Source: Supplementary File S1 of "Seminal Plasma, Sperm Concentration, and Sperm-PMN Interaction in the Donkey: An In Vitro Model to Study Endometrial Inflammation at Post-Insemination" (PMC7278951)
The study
The authors isolate polymorphonuclear neutrophils (PMN) from the peripheral blood of Catalonian jennies, mix them with extended jackass semen containing seminal plasma, incubate at 37 °C for up to 4 h, and score sperm motility, viability and sperm-PMN binding at several sperm concentrations, with or without the PMN activator FMLP or its vehicle DMSO.

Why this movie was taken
It illustrates sperm and PMN together in one sample at 500 × 10^6 sperm/mL (PMN given as 100 × 10^6 per mL; elsewhere in the paper the units vary). Single greyscale panel, no labels, clock or scale bar. No stain or fluorescent marker is stated for the movie. The motility system used negative phase contrast, but the optics of this movie are not specified. Incubation time, presence of FMLP or DMSO, and frame interval are not stated.

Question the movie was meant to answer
How do donkey sperm and PMN behave when mixed, in terms of contact between them and sperm movement?

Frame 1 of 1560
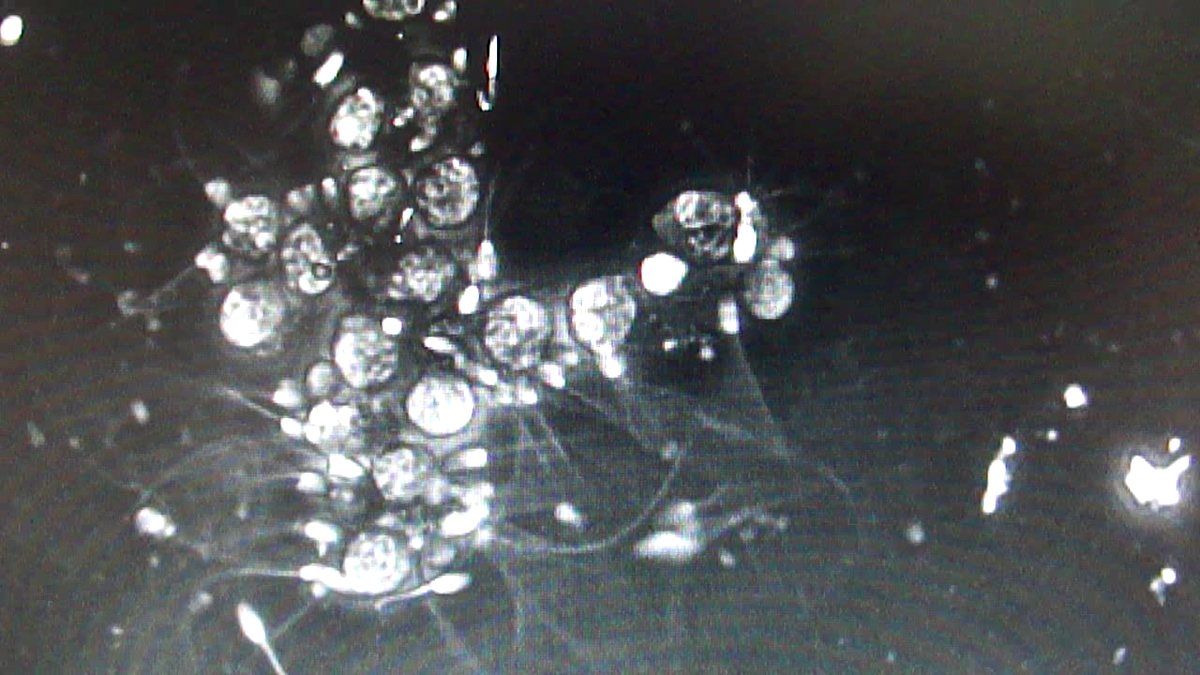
This is a cell-level model of the jenny's uterus after insemination. In equids, neutrophils (PMN) enter the uterine lumen after mating and clear sperm by attaching to them, engulfing them, or trapping them in extruded DNA (NETs). Seminal plasma proteins can modulate that attachment. Here blood PMN meet sperm and seminal plasma without endometrium, so the movie can probe whether contact holds and whether attached sperm keep swimming.

The system is already well into the encounter: well over a dozen PMN have gathered into a branching cluster, with sperm packed around and between them. The PMN are the large, rounded cells, whose mottled interiors fit granules and a lobed nucleus, though no stain separates the two. The sperm are the small, smooth ovals, many with heads against PMN and flagella fanning outward along the lower edge. That head-in, tail-out arrangement suggests attachment through the head, but persistence under tail movement has to be shown. The faint, smeared flagella are probably beating, or partly out of focus.

Few sperm lie free nearby, so most in this field are in the cluster. Sperm-to-sperm sticking or NET strands could help hold it together, but neither is resolved, and no sperm is clearly inside a PMN.

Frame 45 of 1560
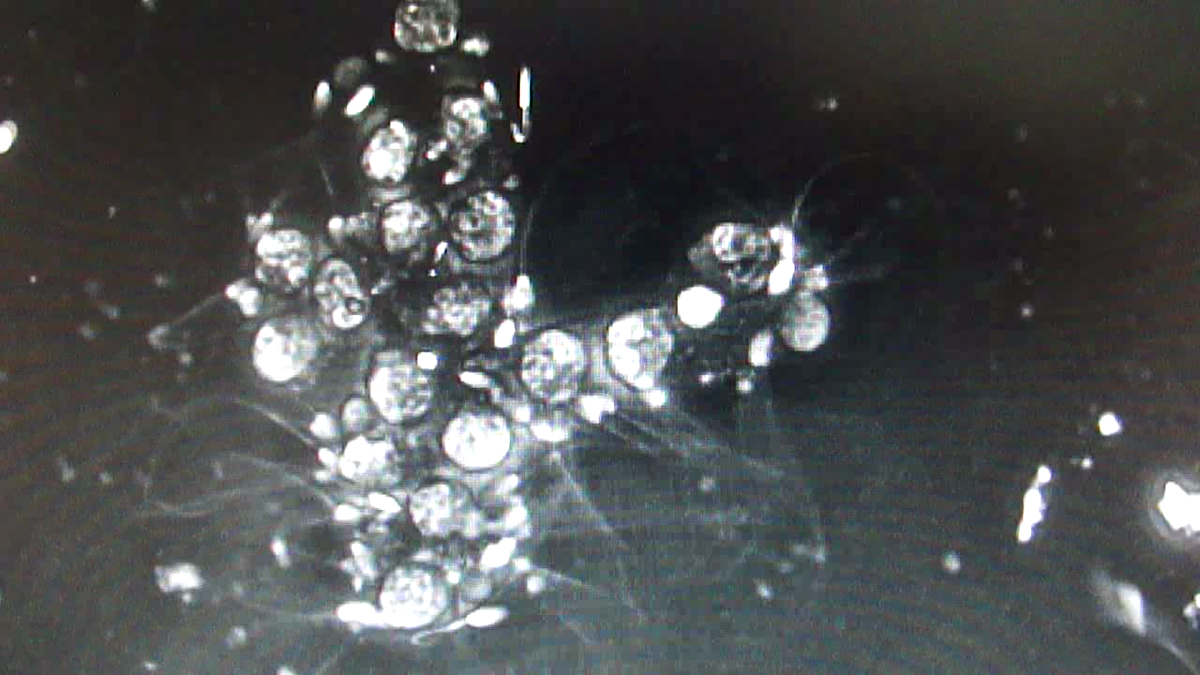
The attached sperm are alive and pulling, but the PMN hold them. Along the underside of the cluster's side arm, flagella sweep from broad arcs to straighter, downward or outward poses, while their heads rock only slightly beside the same PMN. This settles one earlier doubt: the smeared tails are beating, and head contact withstands that force over this short span. Binding therefore stops progress without stopping the flagellar motor. Receptor-mediated adhesion or DNA strands could both anchor a head this way. The PMN keep their rounded outlines, with no engulfment visible.

Not every contact lasts. At the upper left flank, a sperm that has come away from a neighbouring head moves down the flank as a blurred body, about three PMN diameters off by frame 7. A free sperm heads away beneath the arm, and one later swims in past the debris to the same place.

Between about frames 7 and 10, unrelated cells jump to new positions together, and from frame 31 the whole sequence returns. The footage therefore replays a clip about 30 frames long, and repeats do not extend the evidence for persistence. The cluster's displacement is shared by the debris, so it is not cell migration.

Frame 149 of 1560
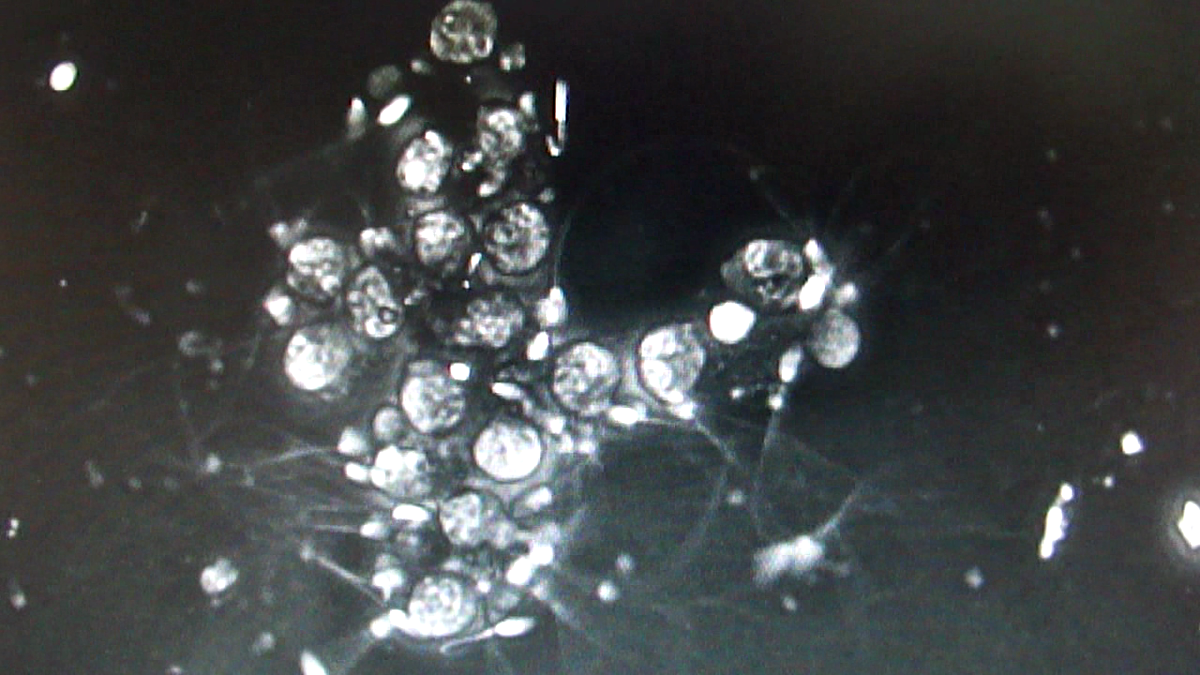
The PMN still hold their sperm by the head while the flagella keep driving. Beside the PMN where the side arm joins the main cluster, a tethered sperm head looks narrow, then broad, as its tail quivers. At its broadest it splits into two lobes, so a second head probably lies behind the first and part of the change is the two moving apart; rocking at a flexible contact can explain the rest. Heads under the arm also shift in brightness and angle without leaving their PMN.

Unattached sperm remain motile: the swimmer below the arm keeps reappearing along its earlier route, and the sperm at the cluster's upper left flank is beside its neighbour, then away, then abruptly back. Both return to matching positions together, as the 30-frame replay predicts, so these passes are not new arrivals or rebinding and do not prove longer-lasting adhesion. The PMN show no spreading, crawling or engulfment, as expected if very little real time is being repeated.

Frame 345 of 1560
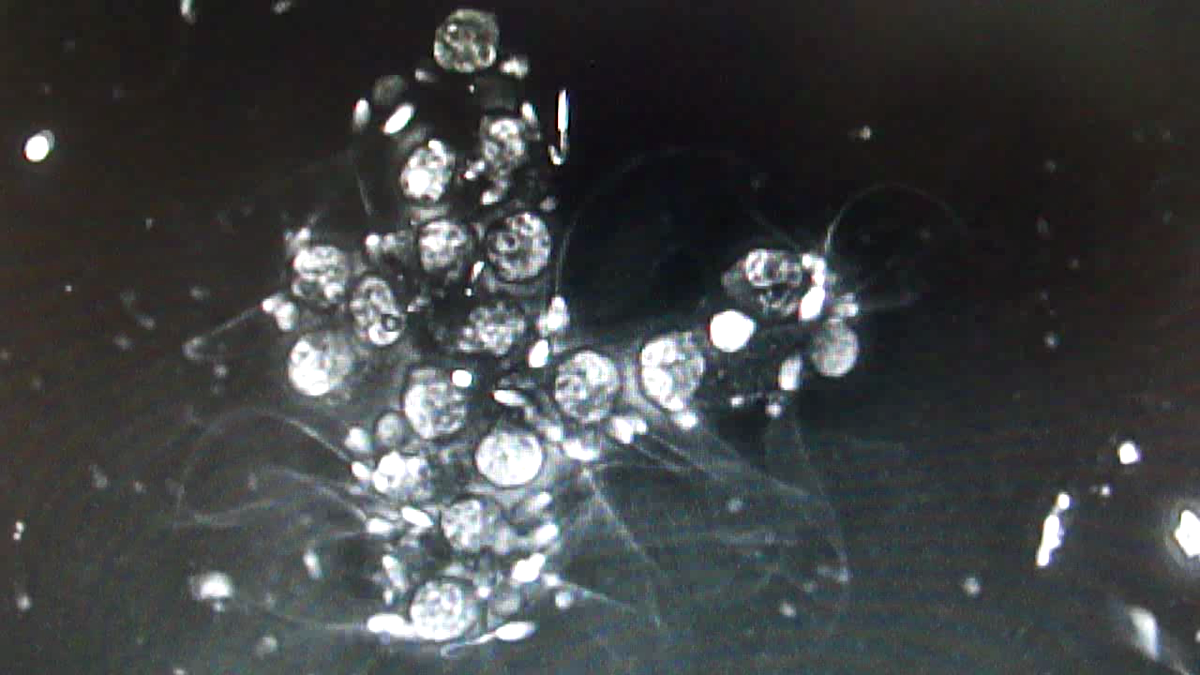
The PMN keep the same sperm tethered while one free sperm passes by. At the outer end of the side arm, one flagellum now throws a wide loop, and tails along the lower left of the cluster change from near-straight lines to long arcs, yet their heads stay beside the same PMN. Anchored this way, the dynein-driven flagellum probably spends its force bending the tail and rocking the head instead of advancing the cell.

The swimmer enters beyond the debris, crosses beneath the arm and heads down and away, then is back at its entry point, for example around frames 256, 286 and 316. A blurred body on the upper left flank is the sperm that comes away from its neighbour there, and it too is abruptly back each time. The same 30-frame clip is therefore still replaying, and this interval adds no fresh evidence for how long attachment lasts. Within the clip, the tethered heads outlast many sweeps of their tails while the swimmer passes uncaptured. No engulfment is visible, and PMN neighbours and interiors look unchanged.

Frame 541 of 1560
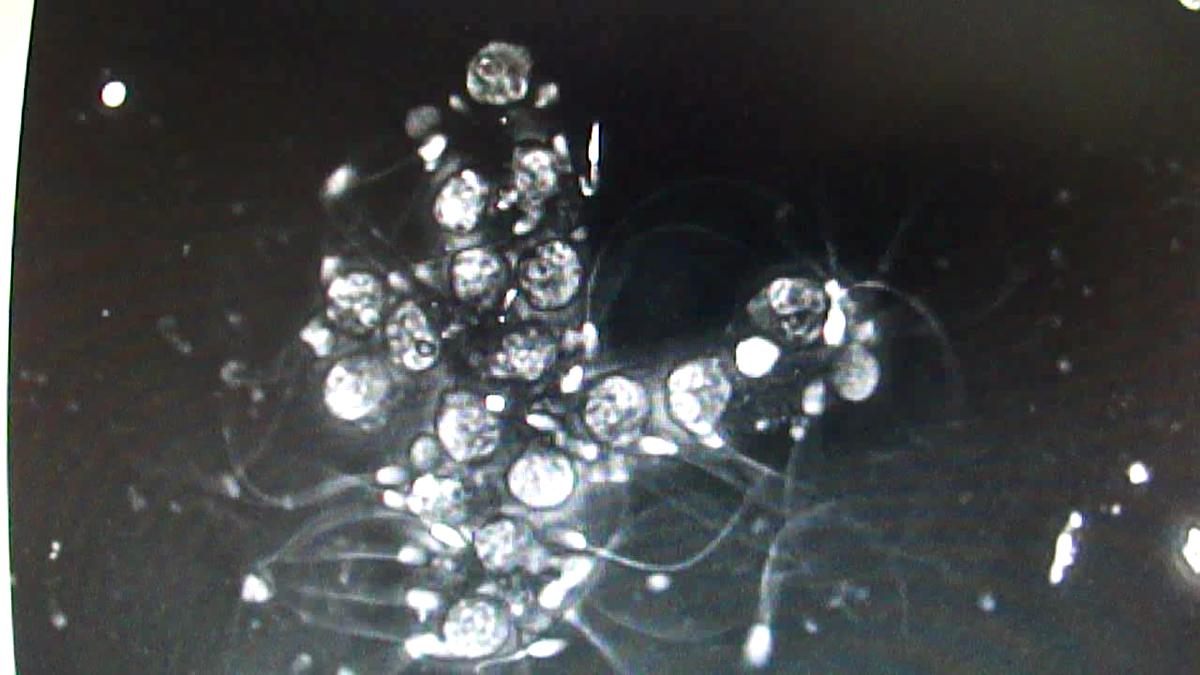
The PMN keep most of their sperm, but one loosely placed sperm is seen leaving. Of two sperm heads at the cluster's upper left flank, the outer one rocks beside its neighbour, then moves off head-first, its tail trailing back to the cluster; in this frame it is about one PMN diameter from its starting place. It was beside another sperm rather than clearly against a PMN, so this shows a weak contact giving way, perhaps between sperm. The departure recurs in every replay of the clip and is one event, not many.

At lower left, a sperm-sized bright body stays outside the cluster while several flagella from it sweep up to the body. It wobbles but keeps its place, so entanglement with those tails, unseen DNA strands or simple passive jostling could all explain it.

The free sperm again crosses from beyond the arm and ends beneath it, head pointing away from the PMN. Its tail overlaps a tethered flagellum, so capture is not shown. The PMN remain rounded, with no engulfment visible.

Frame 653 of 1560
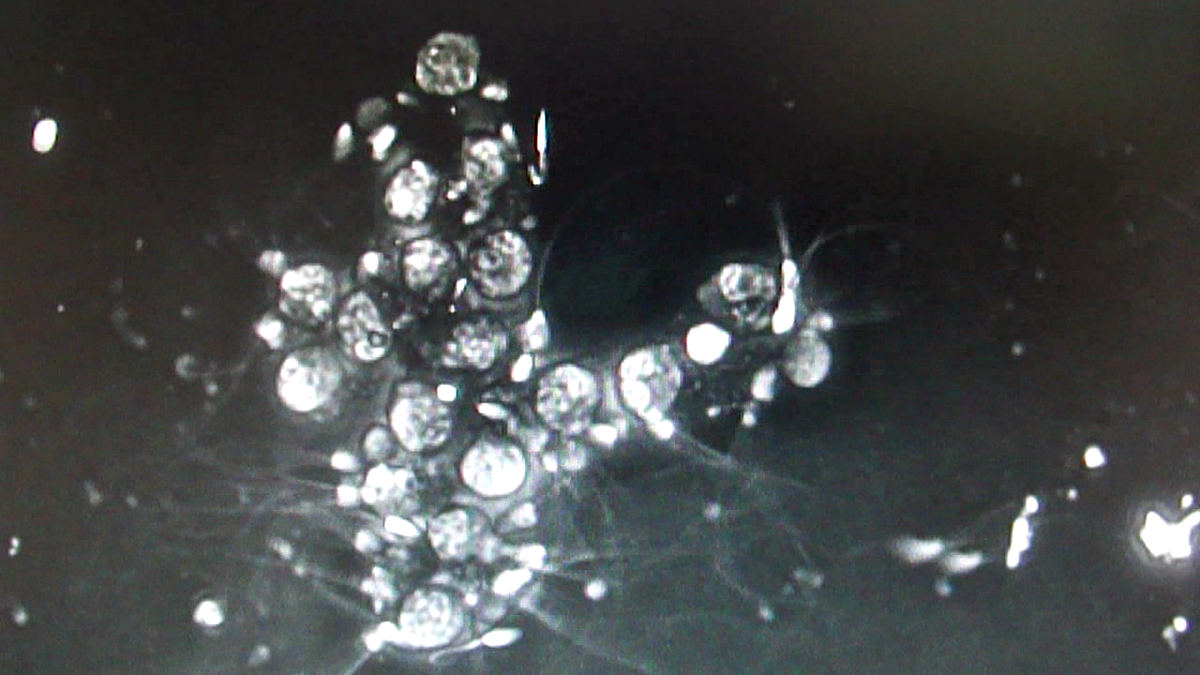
The PMN keep the firmly attached sperm, and the only departures in view are of sperm that were not clearly held by a PMN. At the upper left flank, the outer head leaves its neighbour and curves down the flank, then is abruptly back without any return path. The swimmer beneath the arm and the tethered tails jump at the same moment, so the return is the clip restarting, not a tether recoiling. At the outer end of the side arm, a sperm beside the terminal PMN pivots, with its tail now upward rather than outward, so the anchor is flexible.

The free sperm beneath the arm was not captured: it heads down and away, and the swimmer that next comes past the debris is probably the same cell replayed.

At lower left, flagella again sweep up to the outlying body and away from it in successive poses. It wobbles without leaving, so an attachment to those tails is possible, though simple overlap would look similar. The PMN stay rounded in the same arrangement, with no engulfment visible.

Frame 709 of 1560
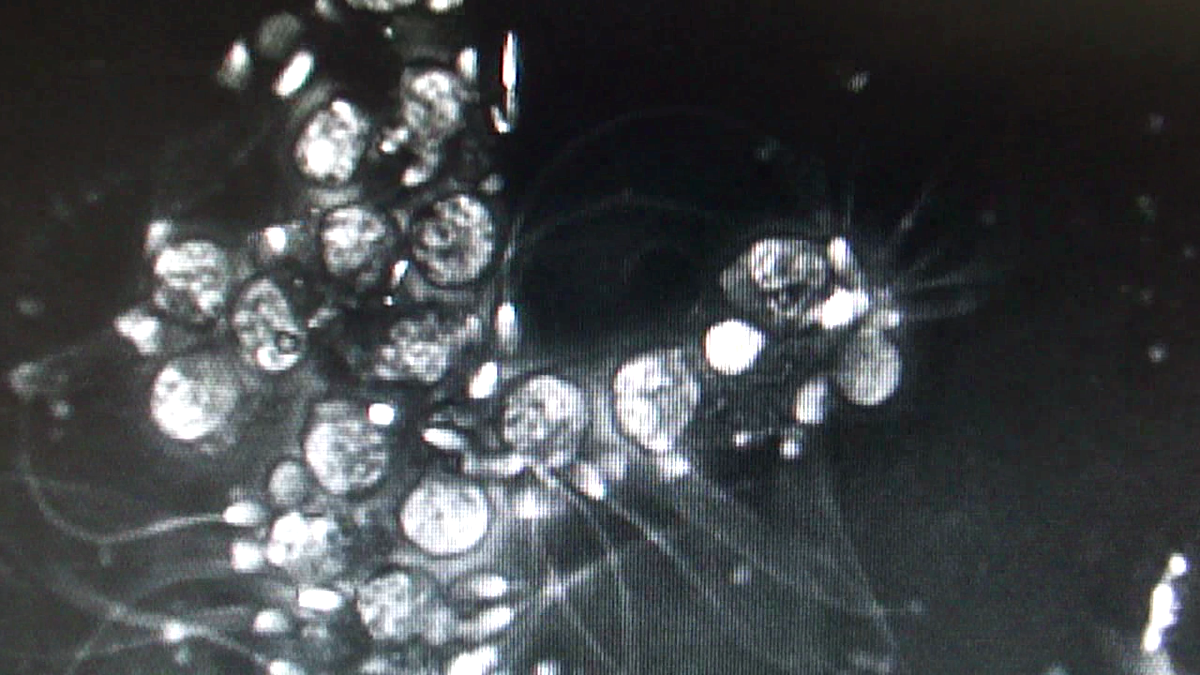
The PMN hold their sperm through this interval, and the flagella show most clearly that binding has not shut down their motors. By the end, tails fan from the outer side-arm PMN like a brush, and at lower left one sperm throws a long arc while its head stays against the cluster. The larger-looking PMN reflect a closer view, not swelling or spreading.

At the upper left flank, the outer sperm head again leaves and a blurred body appears farther out, then the head is beside its neighbour once more. The same poses and swimmer positions recur with it, so this is the replayed departure and neither a new release nor a tether swinging back. What I called one pivoting sperm beside the terminal PMN now looks like at least two heads, at different angles.

One PMN contains, or lies beneath, a small dark-rimmed body, possibly a vacuole or a droplet; it does not change, so it does not show engulfment.

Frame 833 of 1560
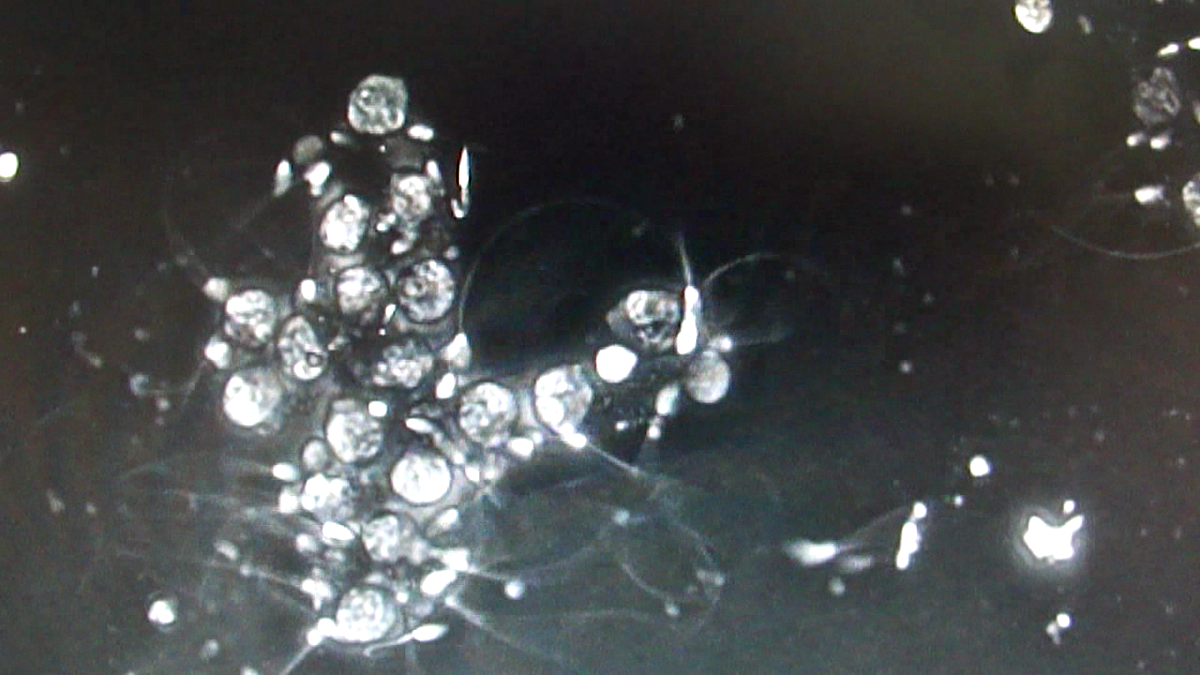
The PMN gather and hold sperm at more than one site. The wider view brings in a second group toward the far edge, where a few PMN have sperm heads beside them and a long flagellum extends outward, probably from another tethered sperm. Most sperm in view lie against PMN, with few in the open fluid between, which fits efficient capture, though fluid trapping or NET strands could also concentrate them. The PMN's smaller appearance is only the wider view, not shrinkage.

Within the main cluster, a sperm head beside a central PMN alternates between compact and bright and broader and dim, from rocking on its anchor or from two overlapping heads moving apart. This alternation, the upper-flank head's disappearances and a free swimmer near the debris recur in step, so the same moments are replaying. The interval therefore extends the evidence for binding in space, not in time. No engulfment is visible.

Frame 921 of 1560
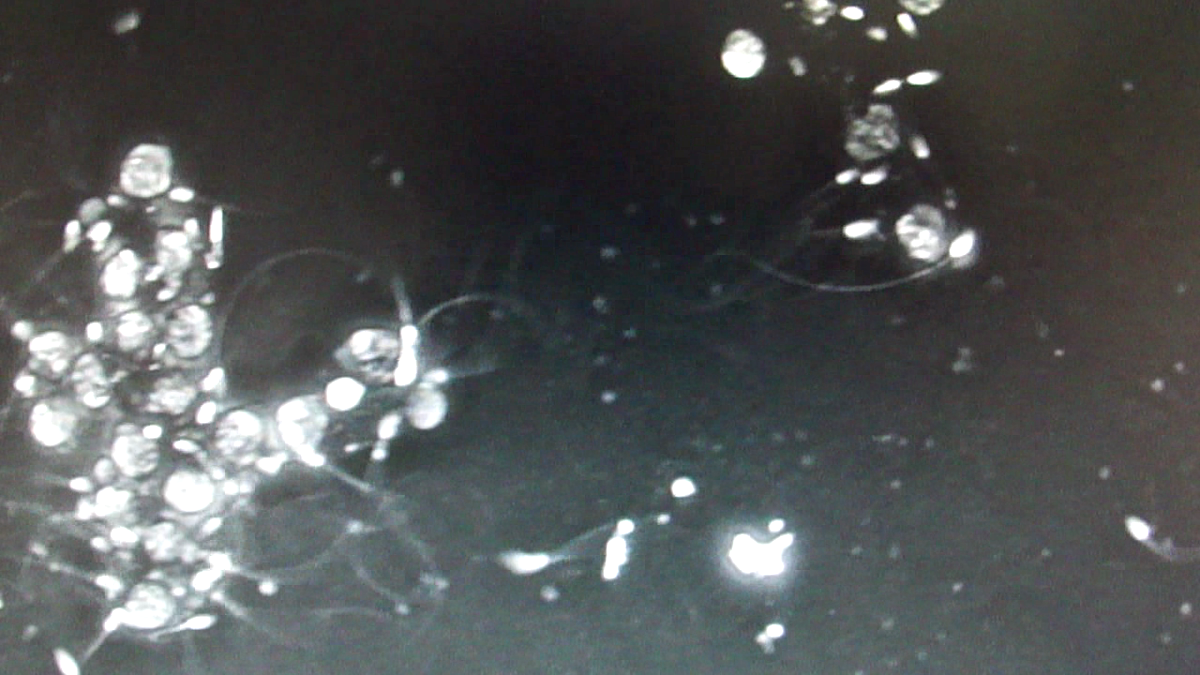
The PMN in the second group also hold sperm, so the main cluster is not a lone case. Here a loose chain of PMN comes into view with about ten sperm heads beside and between them. The long flagellum seen earlier now appears to trace back to a head against the far side of the lowest PMN, passing beneath that cell, which supports head attachment.

Several heads lie in the gaps without clearly touching a PMN; unseen DNA strands, sperm-to-sperm sticking or simple settling could keep them there. One bright, rounded PMN stands apart with no sperm on its visible outline, so binding probably varies between PMN through activation state or chance encounter.

The fluid between the groups holds almost no sperm, though a lone one lies beyond, apparently unbound. In the main cluster, flagella and nearby swimmers alternate between the same poses, again probably replay, so this interval adds no evidence on how long attachment lasts. No engulfment is visible.

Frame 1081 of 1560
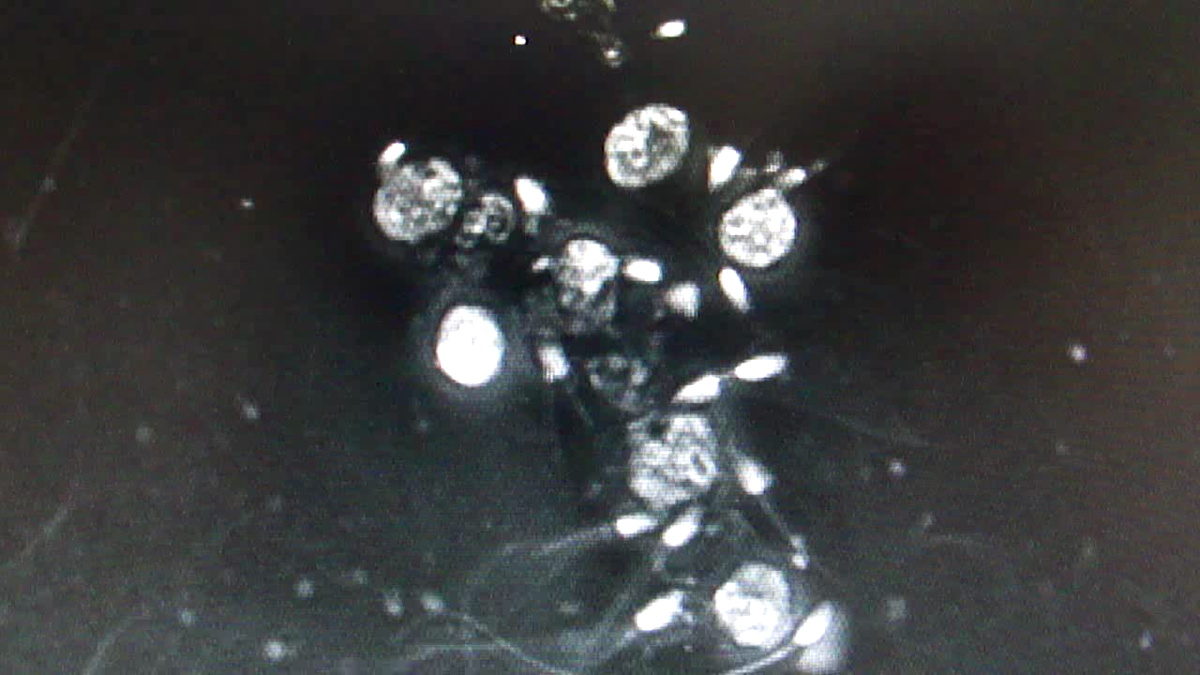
The second group's PMN also hold live, pulling sperm, and the closer view shows that their contacts and the leukocytes themselves vary. Near the bright cell, a sperm's flagellum changes from curved to straight to angled while its head stays put, which fits a flexible anchor resisting flagellar thrust. Beside the right-hand PMN, another head first lies flat along the cell, then turns nearly upright on its tip, and at the end of the cycle is blurred with a small gap between it and the PMN. It is probably working loose; its sudden return to the oblique pose is the clip restarting. A blurred free sperm also comes close to the outer side of the lowest PMN, around frames 997 and 1027, without capture being shown.

Some PMN are compact and granular, while others near the group's centre are dim, ragged and vesicle-filled, probably degranulating, dying or releasing DNA; poor focus could contribute. Some heads lie beside this faint cell material, which could hold them as well as intact PMN do. The bright cell carries no sperm on its outline and may be a PMN in another state or a different leukocyte; overexposure could hide its interior.

The lower ragged PMN contains an oval, rimmed body, perhaps a vacuole. It was already formed when resolved, so it does not demonstrate engulfment.

